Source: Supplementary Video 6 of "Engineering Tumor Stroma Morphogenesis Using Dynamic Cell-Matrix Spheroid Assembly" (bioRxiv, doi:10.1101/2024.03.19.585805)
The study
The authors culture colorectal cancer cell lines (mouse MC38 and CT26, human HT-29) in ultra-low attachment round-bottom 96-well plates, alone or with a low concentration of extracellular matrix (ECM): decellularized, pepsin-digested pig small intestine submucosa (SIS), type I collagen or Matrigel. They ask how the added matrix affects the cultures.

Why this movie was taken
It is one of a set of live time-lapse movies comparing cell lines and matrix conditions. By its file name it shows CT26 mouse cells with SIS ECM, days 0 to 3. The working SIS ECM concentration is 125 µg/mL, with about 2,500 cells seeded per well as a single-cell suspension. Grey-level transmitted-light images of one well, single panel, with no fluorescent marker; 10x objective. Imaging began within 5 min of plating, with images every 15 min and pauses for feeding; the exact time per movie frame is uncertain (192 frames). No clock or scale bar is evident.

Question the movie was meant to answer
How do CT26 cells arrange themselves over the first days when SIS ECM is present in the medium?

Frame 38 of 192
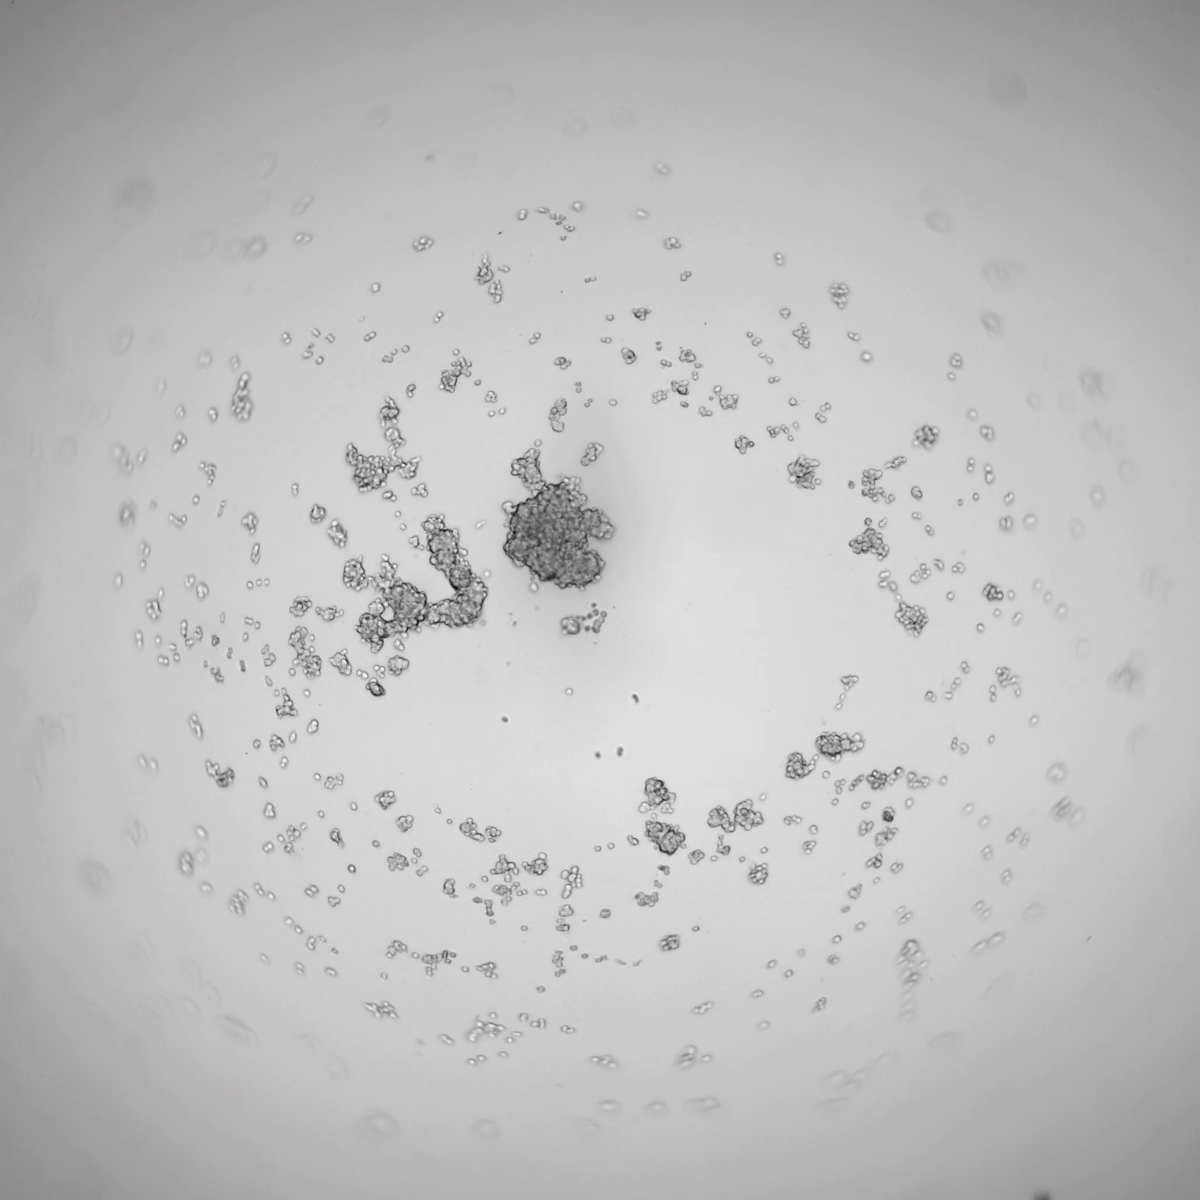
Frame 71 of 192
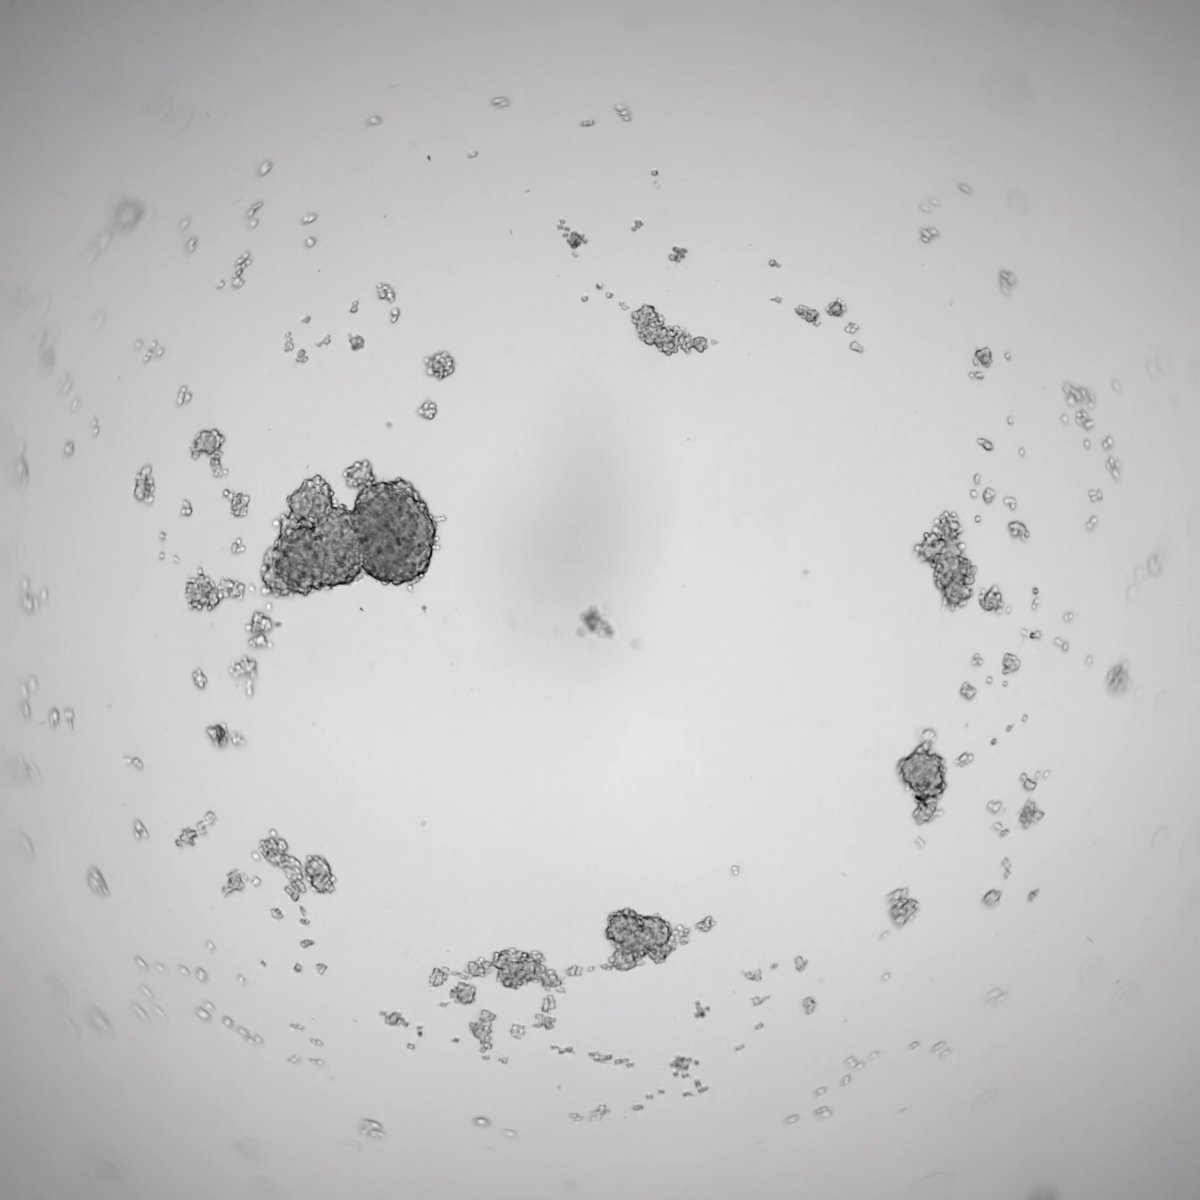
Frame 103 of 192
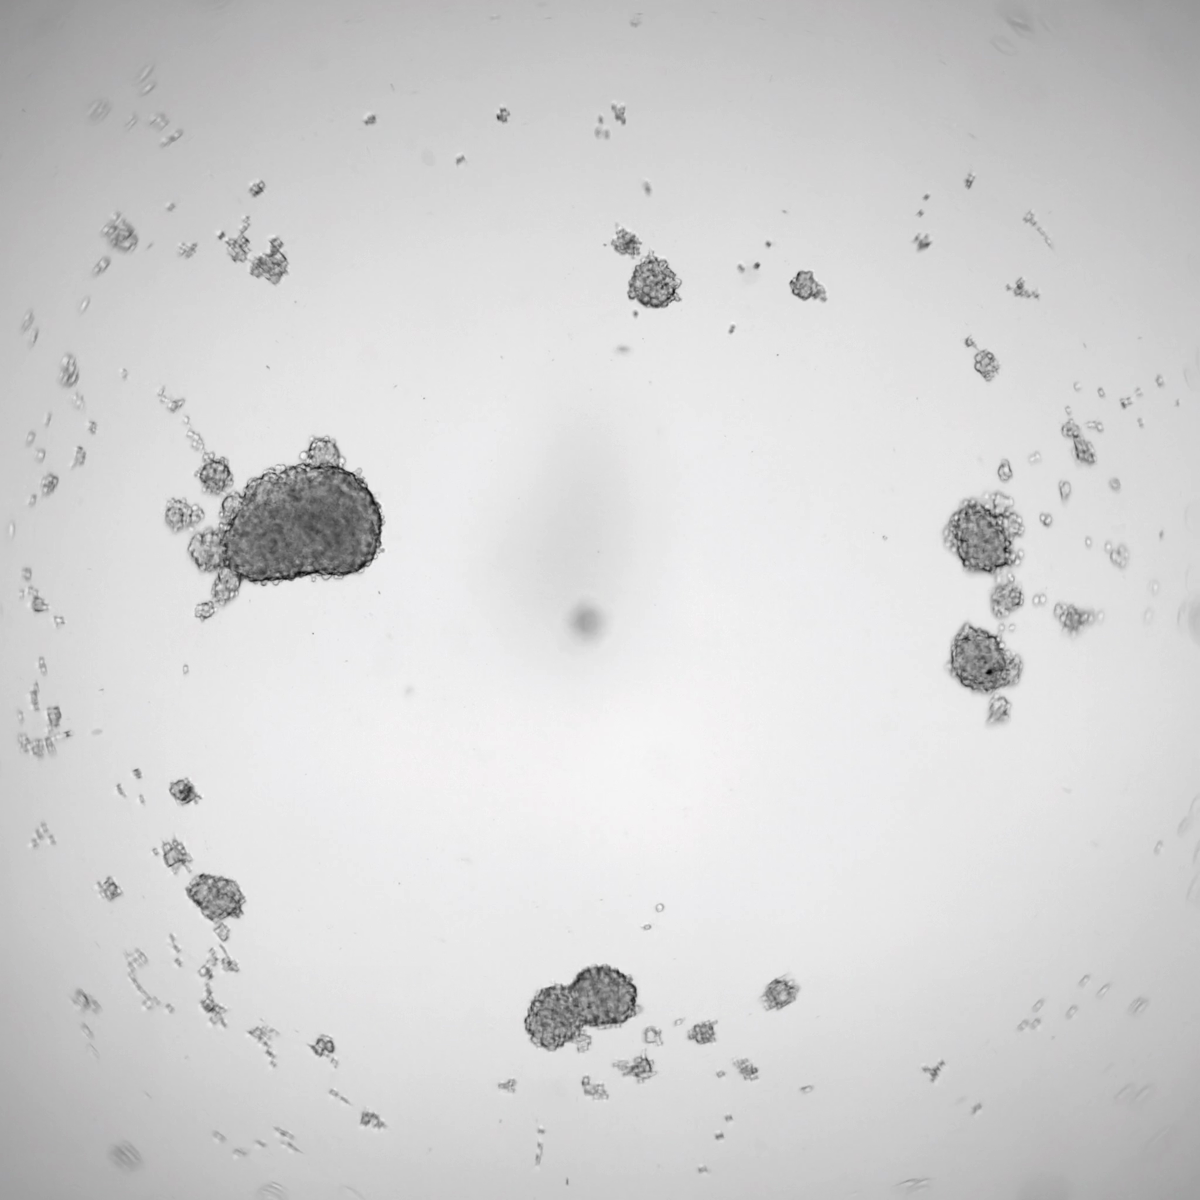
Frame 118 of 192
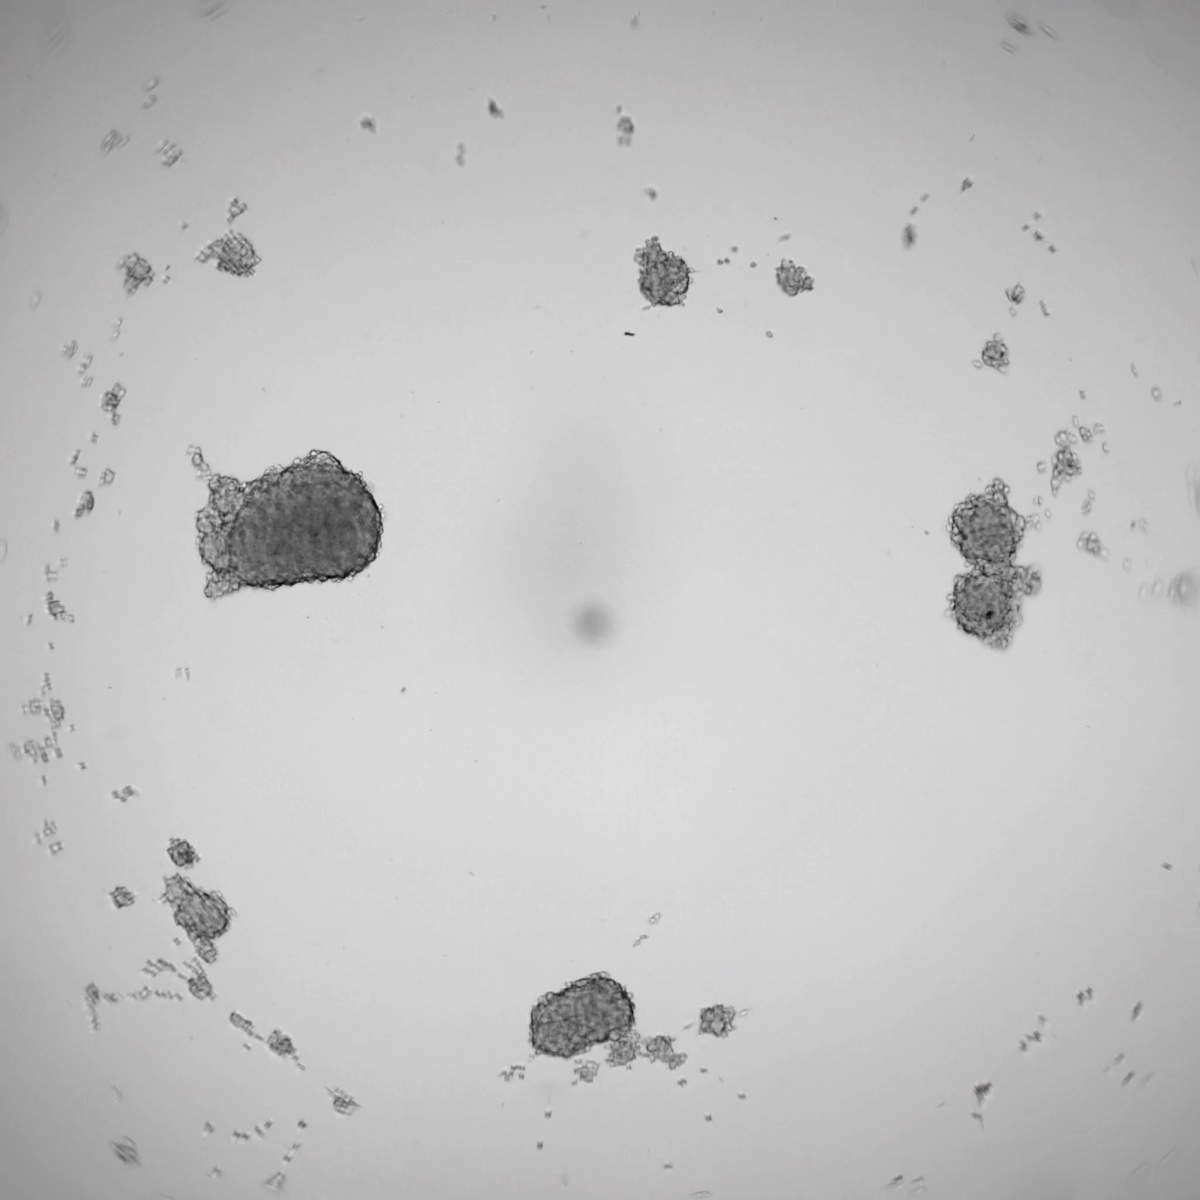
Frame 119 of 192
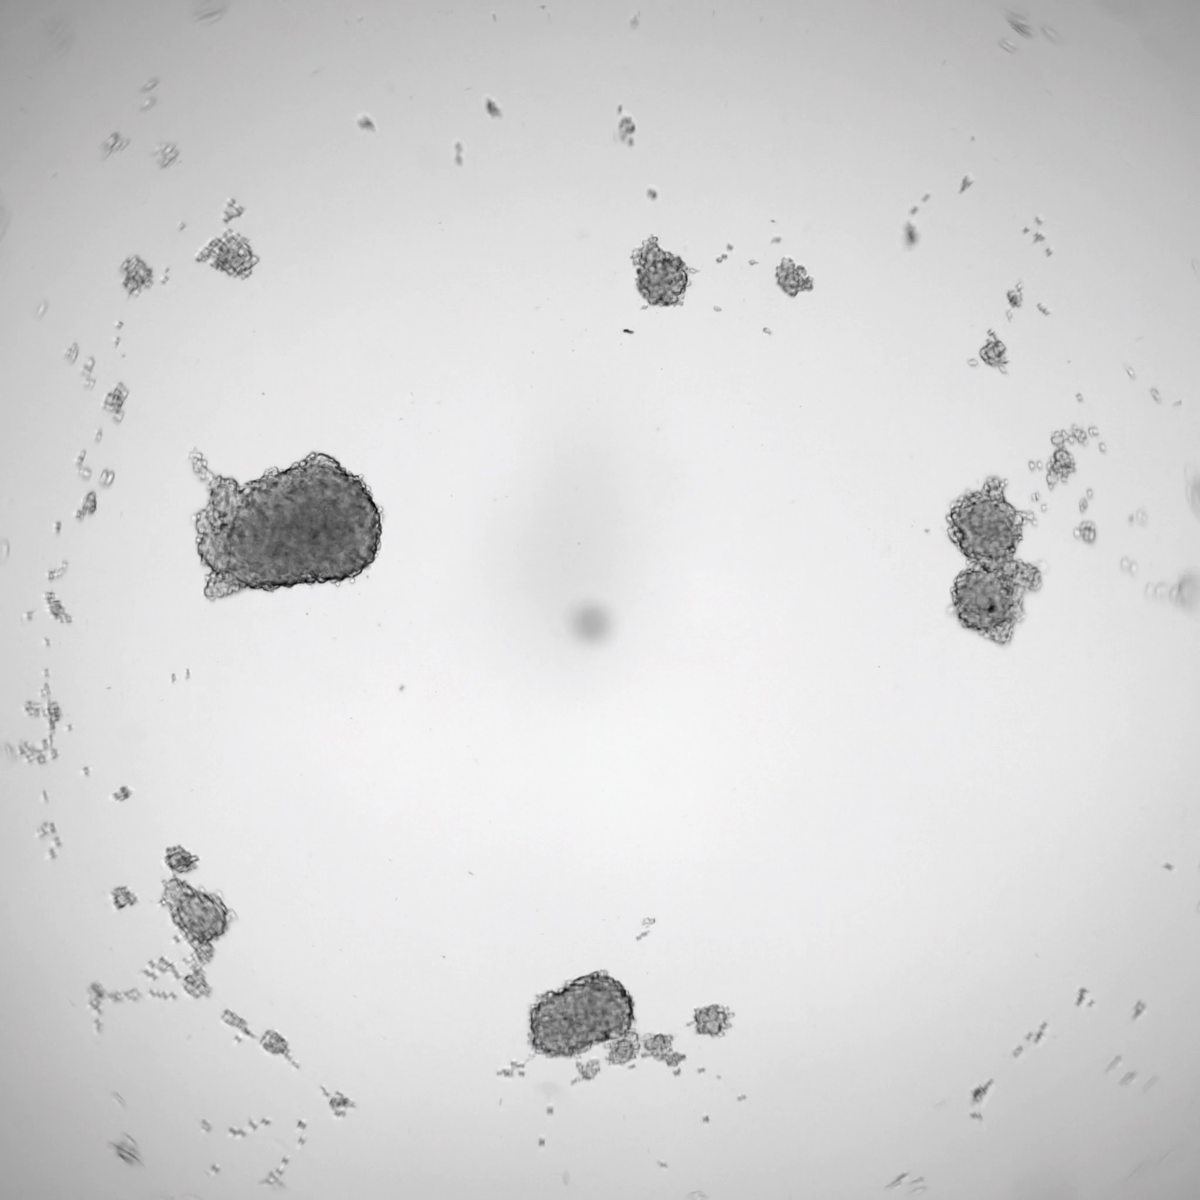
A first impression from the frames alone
The outward retreat is slow and sustained, unlike the recoil of a torn elastic sheet. Seen: after the linking chain parts (frames 22-23), the lower ring clumps barely move at first. They then travel outward at a roughly steady pace from about frame 28 to 82, slow, and nearly stop by about frame 103-112. Known: a cut elastic sheet recoils fastest immediately after rupture and then decays. Inference: the notes' picture of a torn sheet springing back does not fit this time course well. Continued active contraction toward a wall-anchored outer zone, or viscous dewetting of a cell-laden matrix film from the lowest point, fits better. Cells would then be carried up a slope against gravity for most of a day.

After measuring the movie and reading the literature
Edge clumps retreat slowly outward as a front
In one well of colon-cancer cells with gut matrix, seven of eight tracked clumps moved slowly outward from a bare patch, and in the sectors measured the movement reached cells further out later and later; what drives it was not tested.

First, what is missing. Nothing here tests cause: there is no inhibitor, bead or labelled matrix, and the supposed film is not visible. Uphill motion is inferred from the shape of the well. Control wells were judged by eye and pooled velocity only.

The movement the first reader described is there. With SIS matrix, CT26 cells do not gather into one disc as they do alone; they clump, and the lowest floor becomes bare. Seven of eight tracked clumps end further out at frame 112 than at 22; the upper-left one goes inward. The best-followed clump goes from 189 to 377 px, slowly at first, fastest around frames 39-55. None of six fitted tracks is fastest at the start and five start slowly, but the right-upper clump moves at once and recoil fits it almost as well. The bottom-left clump is still moving at frame 112, so the stop is not universal.

In the lower and right sectors, movement begins later further out: 114 of 145 features gave an onset, median frame 31 at radius 150-200 px and 72 at 350-430 (Spearman 0.86). Thirty-one gave none, mostly far out, and slower outer speed makes part of the delay. At frames 38-46 motion is confined to about 60 px ahead of the edge; later it spreads and is noisier.

This argues against one elastic snap, and against an outer zone that contracts as a whole. It fits local pulling at a free edge, or passive dewetting or peeling of a film; I cannot separate these. Repeated tears or friction-limited recoil remain open. Frames 22-23 are not a clean rupture, since the floor above the lower clumps was already mostly bare. Flow is unlikely: 10 of 10 later debris tracks do not move out by more than 0.4 px/frame, though three unverified earlier tracks near the left mass do.

In the one other SIS movie opened (MC38), five of five chosen outer clumps end further out, three after first moving in, while the main mass goes to the centre. Four movies without SIS show no sustained rim retreat, a weak absence: the pooled measure largely misses MC38+SIS too, and MC38 collagen drifts slightly outward late. One well each.

The source text describes motion towards the centre over four to five days; its Fig. 3b shows cleared centres with SIS. The movie covers only the early phase, so later coalescence is not contradicted. Other figures and supplementary pages were not opened. Hole opening followed by active dewetting is known in smooth muscle sheets (PMC10008632). What is left as new is this setting and the measured front.

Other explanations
(a) Passive viscous dewetting or peeling of a pre-stressed film: gives front-like onset, near-steady speed and a collecting rim; not separable from active pulling here; about 30%. 
(b) Elastic recoil. One instant snap: 0 of 6 tracks fastest in the first bin and outer onsets up to about 40 frames later; under 5%. Many successive tears, or recoil slowed by friction (which gives a widening zone, as seen): open; about 10%. 
(c) Whole wall-anchored outer zone contracting together, one reading of the first proposal: r>430 stays near 0 to about frame 100 and motion is near the edge at frames 38-46; about 5%. Outer anchorage itself is compatible. 
(d) Crawling up a matrix gradient: not tested; about 5%. 
(e) Flow, tilt, drift or optics: small frame shifts, 10 of 10 later debris tracks not moving out by more than 0.4; three unverified frame-44 tracks do move out; under 5%.

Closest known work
Nearest opened: PMC10008632 (passages): contractility opens a hole in smooth muscle sheets on fibronectin glass, modelled as viscoelastic fracture, then active dewetting; motion is larger near the hole, speed rises progressively (peak about 150 um/h), then falls. Same: delayed rise, edge-localised motion, clusters. Left as new: discrete carcinoma clumps in a low-attachment curved well with dilute SIS, lasting tens of frames, with onset times rising with distance. PMC12187822 (passages): CT26-collagen microtissues pull on pillars, 3.4 uN at 24 h; contractility, no hole retreat. PMC11188064 is the source preprint (listed a check, read by DOI). Douezan (cell-monolayer dewetting) and Perez-Gonzalez (active wetting) are cited in PMC10008632 and were not opened.

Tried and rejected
Sector edge radius (innermost textured point) was noisy from debris and stragglers, so the edge-distance profile is only approximate. Frame-44 debris tracks near clumps were contaminated or unverified. One dense-tracking run gave no output, replaced by a lighter one. Field-wide inward velocity after about frame 130, up to -1 to -2, coincides with defocus and was not interpreted. Before frame 22 motion was inward, -0.2 to -1.1. Pooled averages hide the MC38 retreat. The lower-right MC38 track may have changed object. Not done: AIC, front analysis in the left sector and in MC38, individual tracks in control wells.

